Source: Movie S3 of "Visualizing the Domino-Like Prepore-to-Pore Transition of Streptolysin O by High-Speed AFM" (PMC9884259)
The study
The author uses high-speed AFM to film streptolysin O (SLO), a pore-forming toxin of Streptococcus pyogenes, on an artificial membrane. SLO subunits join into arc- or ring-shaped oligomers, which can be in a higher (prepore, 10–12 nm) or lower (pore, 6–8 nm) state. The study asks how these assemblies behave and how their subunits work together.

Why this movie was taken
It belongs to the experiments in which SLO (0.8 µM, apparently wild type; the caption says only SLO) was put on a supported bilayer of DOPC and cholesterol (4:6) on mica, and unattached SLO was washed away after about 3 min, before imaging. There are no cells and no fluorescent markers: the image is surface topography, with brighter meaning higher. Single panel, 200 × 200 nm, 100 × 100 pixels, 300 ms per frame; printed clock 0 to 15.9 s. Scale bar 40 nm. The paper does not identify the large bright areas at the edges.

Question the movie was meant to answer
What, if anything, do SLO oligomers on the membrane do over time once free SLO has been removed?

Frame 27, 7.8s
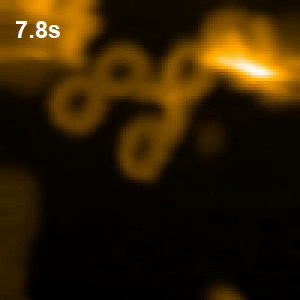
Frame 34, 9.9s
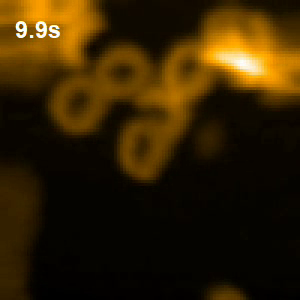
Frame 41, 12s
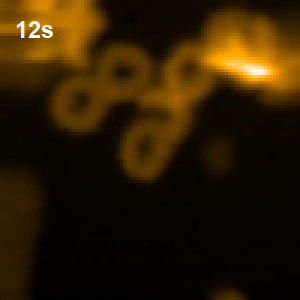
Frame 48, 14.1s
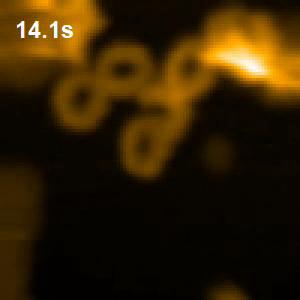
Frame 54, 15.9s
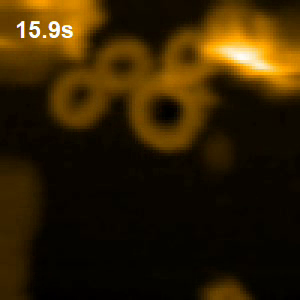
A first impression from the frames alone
An open arc and a neighbouring closed ring are replaced by one larger closed ring, with no free toxin. Seen: an arc and an oval ring persist for more than 10 s, until 15.0 s. The 15.3 s scan catches the switch, and by 15.6-15.9 s one closed ring about 50 nm across stands there with a short spur. The new lumen is centred on the former arc pocket rather than on the oval ring's old lumen. This fits the oval ring opening and its strand swinging round to close the arc. Three other rings and the isolated low particle survive, so no visible outside particle was added. Known: CDC rings are usually described as growing by monomer or small-oligomer addition, and suilysin arcs in the pore state did not merge (PMC4381977). Inference: a closed ring can act as a subunit reservoir, giving late fusion into a ring larger than its neighbours.

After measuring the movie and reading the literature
Toxin arc and neighbour become one larger ring
After free streptolysin O was washed away, one arc and the ring-like oligomer beside it were replaced, within one scan, by one wider ring; the source paper already reports this single event, and the ring-like partner had been seen gaping open 11 seconds earlier.

One event in one movie, already reported by its author. The tests that would settle its mechanism (raw-height mass conservation, repeats, tip-force controls) cannot be run here, and the rough mass check I could run came out against strict conservation.

Streptolysin O builds arcs and rings that insert into cholesterol-rich membrane. The first reader saw an arc and a neighbouring oval ring become one larger ring after free toxin was washed away. This is real. The two sit together until 15.0 s. The 15.3 s scan is a composite: its lower rows still show the oval and its upper rows already show the new ring, with streaked lines between. From 15.6 s a closed ring stands there with a short spur, and the oval's old site is bare. Its ridge diameter is about 34 nm against about 26 nm for its neighbours, and its lumen lies slightly below the membrane, whereas the oval's looked filled.

Supplementary Fig. S3 is this movie. It marks both partners, says they bound at 15.3 s, plots arc length jumping from about 40 to 100 nm and shows unchanged height. The text says pore-state arcs and rings bind each other to form rings, and Fig. S5 counts 47 of 301 arcs that grew. Gasdermin D arcs and slits also fuse into rings; suilysin arcs were reported not to merge.

The idea of a closed ring as a reservoir is only partly supported. Lengths can balance: about 40 plus 83 nm before, 107-118 nm plus a spur (by eye) after; but the paper's 100 nm would leave about 20 nm missing, and apparent volume falls 15-22%. Tip broadening biases that test. The 'closed' partner was also open in one frame at 3.9 s: its rim falls to half over about 50 degrees and its lumen to membrane level, against a minimum of 0.77 in 110 other ring-frames. It then looks sealed for 37 frames. It may always have been a C-shaped strand with touching ends. The paper prints that frame without comment.

Cause is untested. Both rearrangements (2 of 2) break while the tip is crossing these oligomers, so the tip may have helped. No merger appears in 0 of 5 other movies, none of them a matching long post-wash film.

The new ring is about three standard deviations above the paper's 24 nm mean, awkward for its statement of constant subunit number, but it is a single ring. What is left beyond the paper is a small detail about the opening partner.

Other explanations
Rivals 1-4 compete with the best explanation; rival 5 is about the cause and can be true with any of them.

1. Sealed ring breaks and donates subunits (about 25%; the first reader's view). For: unbroken rim in 37 of 37 frames from 4.2 to 15.0 s. Against: the same oligomer was open at 3.9 s; a seam touching or facing the arc's leg would not show.

2. Only part of the oval joins, or the oval is swept away and the arc closes with other material (about 18%). For: volume falls 15-22%, area 17-19%. Against: an arc of about 40 nm cannot alone make a 107 nm ring, and no other visible oligomer is used up.

3. Two overlapping oligomers (about 5%). For: the top of the new rim is higher (86-98 versus about 62-72). Against: that part abuts the bright junction present before; elsewhere the rim is even, and the lumen is below background.

4. Splice, drift or display artefact (under 2%): neighbouring rings stay in place.

5. Tip-assisted change (about 50%). For: both rearrangements (2 of 2; 3.3 and 15.3 s) show cut or streaked lines as the tip crosses these oligomers; with them filling about a quarter of the scan, chance gives roughly 7% (rough inference). Against: the paper describes diffusion and joining as regular behaviour, but I found no force control for it.

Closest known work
PMC9884259 (source, opened), the nearest: the same event, reported and plotted. What is left as new: only that the partner is open in one frame at 3.9 s, and that the product is a size outlier.

PMC6043855 (gasdermin D time-lapse AFM, opened): ends of arcs and slits fuse into larger rings without height change. Same kind of process; different protein, minutes, protein still present.

PMC4381977 (suilysin AFM, opened): pore-state arcs were stable and interlocked arcs did not merge. Contrasts, but the source already supplies the SLO case.

PMC9418332 (perforin-2 HS-AFM, opened): prepore rings open at 1.8 per second. Same ring-opening idea, prepore state, no fusion.

PMC9095878 (gasdermin A3 AFM, opened): inserted arcs grow into arc clusters and rings by addition to free ends.

PMC4841516 (listeriolysin O HS-AFM, opened): over 95% arcs; no arc-plus-ring fusion in the passages read.

PMC9457685 (perfringolysin O, abstract only): an irreversible growing oligomer.

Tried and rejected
Apparent volume and area as a conservation test: came out against (falls of 15-22% and 17-19% from frame 51), but not decisive because filled lumens and tip broadening inflate the 'before' state. First automatic tracks of the oval and of ring C at two frames slid onto bare membrane; repeated with a tethered search. Similar fusion in S2 and S4-S7: none. Opening of other rings: none below 0.77 in 110 ring-frames; frames 12-14 were not measured for the others, the ring under the bright patch was not tracked, and contact with neighbours could hide gaps. A notch by ring C at 0.3 s is unexplained. Which initial ring became the oval could not be settled, because they move within the 3.3 s scan.

